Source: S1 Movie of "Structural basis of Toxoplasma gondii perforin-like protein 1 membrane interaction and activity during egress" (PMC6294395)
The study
The authors examine how PLP1, a pore-forming protein that the parasite Toxoplasma gondii secretes from its micronemes, interacts with membranes. They solve the structure of part of its C-terminal domain, edit a protruding hydrophobic loop (normal sequence MLWLF) in parasites, and test egress from host cells.

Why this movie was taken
It compares the vacuole membrane in four strains grown for 30 h in human foreskin fibroblasts. All express DsRed targeted to the parasitophorous vacuole (red), the compartment enclosing the parasites; where the red signal sits reports whether the vacuole membrane holds it in. Panels, left to right: wild type; plp1 deletion; leucine-to-valine loop mutant (MLWVF); tryptophan-to-alanine loop mutant (MLALF). All were treated with cytochalasin D (1 µM, immobilises parasites) and zaprinast (200 µM, induces microneme secretion). Fluorescence microscopy; the methods give one image every 10 s for 5 min. No scale bar is given.

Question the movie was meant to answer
After zaprinast, does the DsRed signal of the vacuole change in each strain, when, and do the strains differ?

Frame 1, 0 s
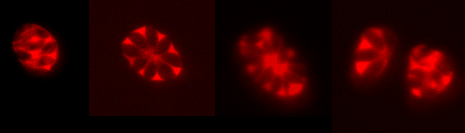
Each vacuole is a compartment inside a fibroblast where Toxoplasma tachyzoites have divided for 30 h, bounded by the parasitophorous vacuole membrane. From other work, this membrane passes small solutes but retains proteins. The parasites secrete DsRed into the lumen, so it fills the spaces between them while their bodies stay as dark, unlabelled outlines. The plp1-deletion vacuole shows this best: elongated parasites radiate as a rosette, with DsRed in wedges between their outer ends and at the centre.

At egress, rising parasite calcium normally triggers the micronemes to release PLP1, which binds the vacuole membrane and assembles into pores. Zaprinast, by blocking cGMP breakdown, should trigger that secretion here. Cytochalasin D blocks the actin needed for gliding, so parasites cannot readily tear their way out, and DsRed escaping into the host cytosol would point to membrane permeabilisation. The two loop mutants test whether the leucine and tryptophan at the tip of PLP1's hydrophobic loop are needed for that.

All five vacuoles, including both in the tryptophan-mutant panel, still hold concentrated DsRed with little outside, so their membranes appear intact as a barrier to protein. Soft haloes are probably out-of-focus light, and brightness differences between strains say nothing yet about PLP1 activity.

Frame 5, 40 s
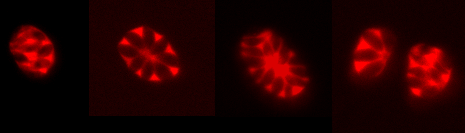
All five vacuoles still hold their DsRed through 40 s, so no strain, wild type included, has yet opened its vacuole membrane enough for the protein to escape visibly. In the wild type, the same bright pockets persist between the same parasites, the vacuole edge stays sharp and the surrounding host cytosol stays dark; the whole vacuole only drifts slightly.

A lag is expected: zaprinast must first let cGMP build up, which in other work activates the parasite's protein kinase G and raises calcium. Micronemes must then fuse, and PLP1 must bind the membrane and assemble into pores. These frames cannot show which step has been reached, and silence at this stage does not yet separate the mutants from wild type.

The leucine-mutant vacuole resolves into clear spokes of DsRed between radiating parasites from about 20 s. This is probably improved focus rather than parasite rearrangement, since the lumen does not dim as leakage would predict.

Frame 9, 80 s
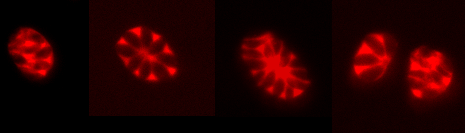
All five vacuole membranes still hold their DsRed at 80 s. In the wild type, bright lumenal pockets persist between parasites and the host cytosol around the vacuole stays dark, so even normal PLP1 has not yet made an opening that lets visible amounts of protein out. Retention in the deletion and loop mutants therefore still cannot be read as a defect.

The tryptophan-mutant vacuoles shift slightly together, which points to movement of the host cell or field, and the wedges and streaks of DsRed between their parasites change shape a little. Slight parasite repositioning or a change in focus could explain this; leakage should instead dim the lumen as a whole, which is not seen. The rosettes keep their arrangement in every strain, consistent with cytochalasin D suppressing gliding, although parasites that had not yet been activated would look the same.

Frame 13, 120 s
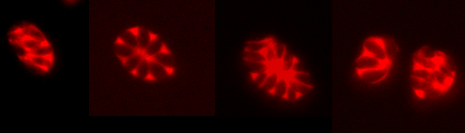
All five vacuole membranes still hold DsRed at 120 s, so any PLP1 secreted so far has not visibly opened the barrier, even in the wild type. What changes there is shape: a narrowing that began gradually becomes pronounced between 110 and 120 s, the vacuole shifts slightly, and the DsRed pockets and dark parasite outlines are rearranged. The pockets stay bright, the host cytosol stays dark and the vacuole's summed signal does not fall, so DsRed is being redistributed within a closed lumen rather than lost.

The host fibroblast may be pulling in, since cytochalasin D also disrupts host actin; fluorescent material, probably another vacuole, has edged into the wild-type field since 100 s, from the opposite direction to the vacuole's own shift. Parasite activation or a tilt of the vacuole could also contribute.

The tryptophan-mutant vacuoles also drift, and in one of them the outer wedges between parasites narrow and curve while the point where the parasites converge fills with brighter DsRed. The leucine-mutant vacuole likewise gains a larger central pool as a large outer wedge shrinks, although sharpening focus may contribute. Lumenal DsRed therefore moves inward in both loop mutants without visible leakage. The deletion rosette barely changes. The strains still do not differ in retention.

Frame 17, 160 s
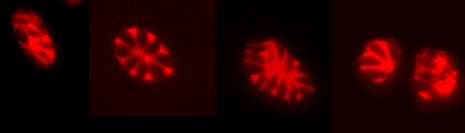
All five vacuole membranes still keep DsRed in at 160 s, 160 s into the recording, and even wild-type PLP1 has not visibly opened its vacuole. The wild-type vacuole does keep changing shape: it shifts and lengthens mostly by 140 s, then slows. Meanwhile a DsRed pool between its central parasites widens and brightens, and the far end grows dimmer and blurrier. Loss at one end with gain in the middle, and dark host cytosol outside, fits lumenal fluid being redistributed or the vacuole tilting through focus, rather than leakage. The brightest pools look saturated, so a small loss could be hidden.

One tryptophan-mutant vacuole becomes rounder as its wedges rearrange, and its neighbour also gains a larger bright pool. Since this resembles the wild type, the remodelling is not evidence of PLP1 pores; host-cell contraction under cytochalasin D or slight parasite movement are both plausible. The deletion and leucine-mutant rosettes barely change.

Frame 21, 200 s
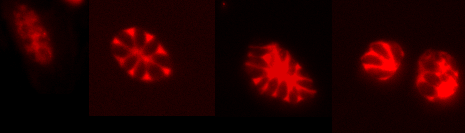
The wild-type vacuole membrane has now become permeable to protein: its DsRed drains into the host cytosol. A faint haze appears beside the vacuole's far end by 170-180 s, while the central pool is still bright. That pool shrinks and dims sharply at 190 s, and by 200 s no saturated lumen is left and a weak glow spreads well beyond the vacuole, probably filling the fibroblast. The parasites stay clustered, so DsRed escapes without them leaving. Bleaching or defocus fits poorly, because the neighbouring fluorescent material stays bright to 200 s and signal appears outside.

This is what secreted PLP1 opening pores would produce. In other work on infected cells immobilised with cytochalasin D, calcium-ionophore treatment permeabilised membranes in wild-type but not plp1-deletion infections (PMC4223073). The steep loss within about 20-30 s suggests many or large openings, though a local tear cannot be excluded.

The deletion and both loop-mutant strains still retain DsRed, so the strains now differ, consistent with a need for PLP1 and its loop, although these vacuoles could simply be slower. The two tryptophan-mutant vacuoles and the leucine mutant become slightly more compact with their bright pools maintained or enlarged, so retention there does not mean that the vacuoles are inert.

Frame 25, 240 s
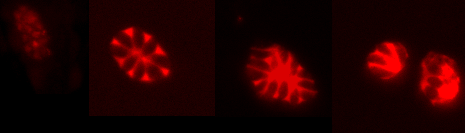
The wild-type vacuole is finishing its loss of soluble DsRed: lumenal signal falls further to about 220 s and then almost levels off, while the glow in the surrounding host cell has reached a steady level since about 210 s. The escaped protein is therefore largely staying in the fibroblast. By 240 s small rounded or granular patches stand out among the clustered parasites. The brightest can be followed back to the central pool, so it is probably DsRed still trapped between parasites; others may be DsRed inside parasites, in their secretory pathway, unmasked as the lumen empties. The cluster stays together, as expected if cytochalasin D blocks gliding, so permeabilisation is separable from parasite exit.

The neighbouring fluorescent material fades abruptly between 200 and 210 s while the wild-type vacuole hardly moves. If it is a second vacuole it may have opened too, but it lies at the edge of view and could have moved out independently.

The deletion, leucine- and tryptophan-mutant vacuoles still hold bright DsRed about 50 s after the wild-type loss. The tryptophan pair do more than drift: both become more compact and their bright pools enlarge, with no haze outside. The leucine-mutant pool shrinks slightly for the first time at 240 s and its surroundings brighten marginally, possibly the start of leakage but too little to call. Retention fits impaired pore formation, but one or two vacuoles per strain cannot exclude delay.

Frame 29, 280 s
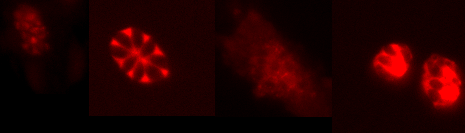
The leucine-mutant vacuole now opens, so MLWVF PLP1 probably still permeabilises the membrane, only later here than wild type. At 250 s the outer DsRed wedges thin and a faint haze appears outside while the central pool still looks saturated. By 260 s DsRed has spread through the elongated fibroblast and the central pool has shrunk to a bright remnant, which is gone by 270 s. By 280 s the host signal levels off and the dark parasite outlines have lost most of their contrast, although the cluster remains about twice as bright as the cytosol. The glow ends at a cell-shaped boundary, suggesting the host plasma membrane still holds much of the protein. The parasites remain clustered.

Loss over about 20-30 s resembles the wild type, so once opened, this membrane leaks about as freely. Valine is also hydrophobic and may preserve membrane insertion. The later opening could be ordinary vacuole-to-vacuole variation.

The deletion rosette is unchanged, and both tryptophan-mutant vacuoles stay bright despite drifting and shifting pools, consistent with tryptophan being more critical.

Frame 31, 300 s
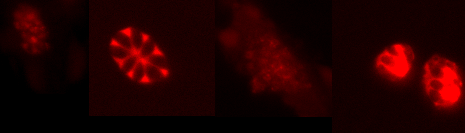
By the end of the recording, the wild-type and leucine-mutant vacuoles have released most of their DsRed, while the deletion and both tryptophan-mutant vacuoles still retain it. The leucine-mutant lumen keeps fading slowly toward the level of the fibroblast cytosol but has not reached it: granules and short streaks among clustered parasites keep the cluster brighter, as in the wild type, probably DsRed inside parasites or trapped between them. The infected cell shifts, mainly after 290 s, and a rounded, DsRed-filled bulge becomes clearer at its margin. This may be a host bleb, since cytochalasin D weakens cortical actin, but a focus change is possible. The glow remains largely cell-shaped and holds steady at one end of the cell, so the host plasma membrane has not obviously released everything; the wild-type host glow has likewise held nearly level since about 210 s.

The wild type has settled, and the deletion rosette is unchanged. The tryptophan-mutant pools stay bright with only slight drift. Valine therefore supports permeabilisation, here about 70 s later than wild type, whereas the tryptophan-to-alanine change resembles losing PLP1. With so few vacuoles, delay beyond 300 s remains possible, and retention alone cannot separate failed membrane binding from failed secretion or pore assembly.

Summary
Toxoplasma parasites divide inside a vacuole whose membrane retains protein, so secreted DsRed fills the lumen around them. Zaprinast should trigger microneme secretion of PLP1, while cytochalasin D blocks the gliding that would carry parasites out. DsRed loss therefore reports opening of the vacuole membrane largely separated from parasite exit.

All five vacuoles retained DsRed through 160 s, although the wild-type vacuole narrowed and lengthened, most clearly from about 110 s, with its summed signal unchanged. A faint haze appeared beside it by 170-180 s, its main pool shrank and dimmed sharply at 190 s, and by 200 s the lumen was dim with a weak glow in the surrounding host cell; loss tailed off by about 220 s. The leucine mutant followed: after a barely detectable start at 240 s its wedges thinned at 250 s, its pool was a remnant at 260 s and gone by 270 s, and the host signal levelled off by 280 s with the parasite cluster still about twice as bright as the cytosol. Parasites stayed clustered in both, with granular signal remaining. The deletion rosette barely changed, and both tryptophan-mutant vacuoles shifted, became more compact and redistributed their DsRed but kept it to 300 s.

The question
The DsRed signal changes in two strains. Wild type loses it mainly at about 170-210 s and the leucine mutant mainly at about 250-280 s, each into the host cytosol. The plp1 deletion and both tryptophan-mutant vacuoles retain it to 300 s. The 160, 240 and 300 s frames show this divergence. For these vacuoles the movie answers clearly. For the strains it answers only partly: with one or two vacuoles each, the roughly 70 s leucine-mutant delay may be ordinary variation, and later opening of the retaining vacuoles is possible. The pattern suggests that valine preserves PLP1 activity and that the tryptophan matters more, but it cannot separate failed membrane binding from failed secretion or pore assembly. Other work favours binding: replacing MLWL at the loop tip with alanines abolished liposome binding by the isolated C-terminal domain (PMC5943054), though that changes more than the tryptophan.

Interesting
First, both opening vacuoles lost most of their soluble DsRed within about 20-30 s after a long, variable lag. This could mean cooperative pore assembly beyond a threshold, a feed-forward rise in parasite calcium and PLP1 secretion, as proposed elsewhere (PMC9113570), or a tear. A narrow six-subunit PLP1 assembly seen in crystals, with a minimum radius of about 1.2 nm (PMC5943054), would probably be too small for a DsRed tetramer, so larger openings are likely. I am moderately sure of the abruptness, not its cause. Faster imaging with a calcium reporter and different-sized lumenal markers would test this.

Second, escaped DsRed remained largely within a cell-shaped boundary, clearest in the leucine mutant, and the wild-type host glow stayed nearly level for about 90 s. This need not mean an untouched host plasma membrane: in other work a small dye enters infected cells in a PLP1-dependent way after ionophore (PMC4223073), and PLP1 is proposed to permeabilise both membranes (PMC9113570). The host membrane may be less exposed to PLP1, or open too little to pass DsRed. I am fairly sure of partial retention, but not of the reason. A host cytosolic fluorescent protein and an impermeant extracellular dye, followed for longer, would test it.

Third, bright pools enlarged and the vacuoles became more compact before any leakage in the wild type and leucine mutant, and without leakage in both tryptophan-mutant vacuoles, where one lost about a quarter of its visible area with its summed signal conserved. The deletion vacuole scarcely did this. Because the tryptophan mutants show it without opening, it is not evidence of protein-sized pores. Activated parasites may still move slightly despite cytochalasin D, or the host may contract or the vacuole tilt or change focus; this is tentative, especially where pools saturate and with one deletion vacuole. Three-dimensional imaging with labelled parasites and vacuole membrane, with and without zaprinast, would distinguish these.

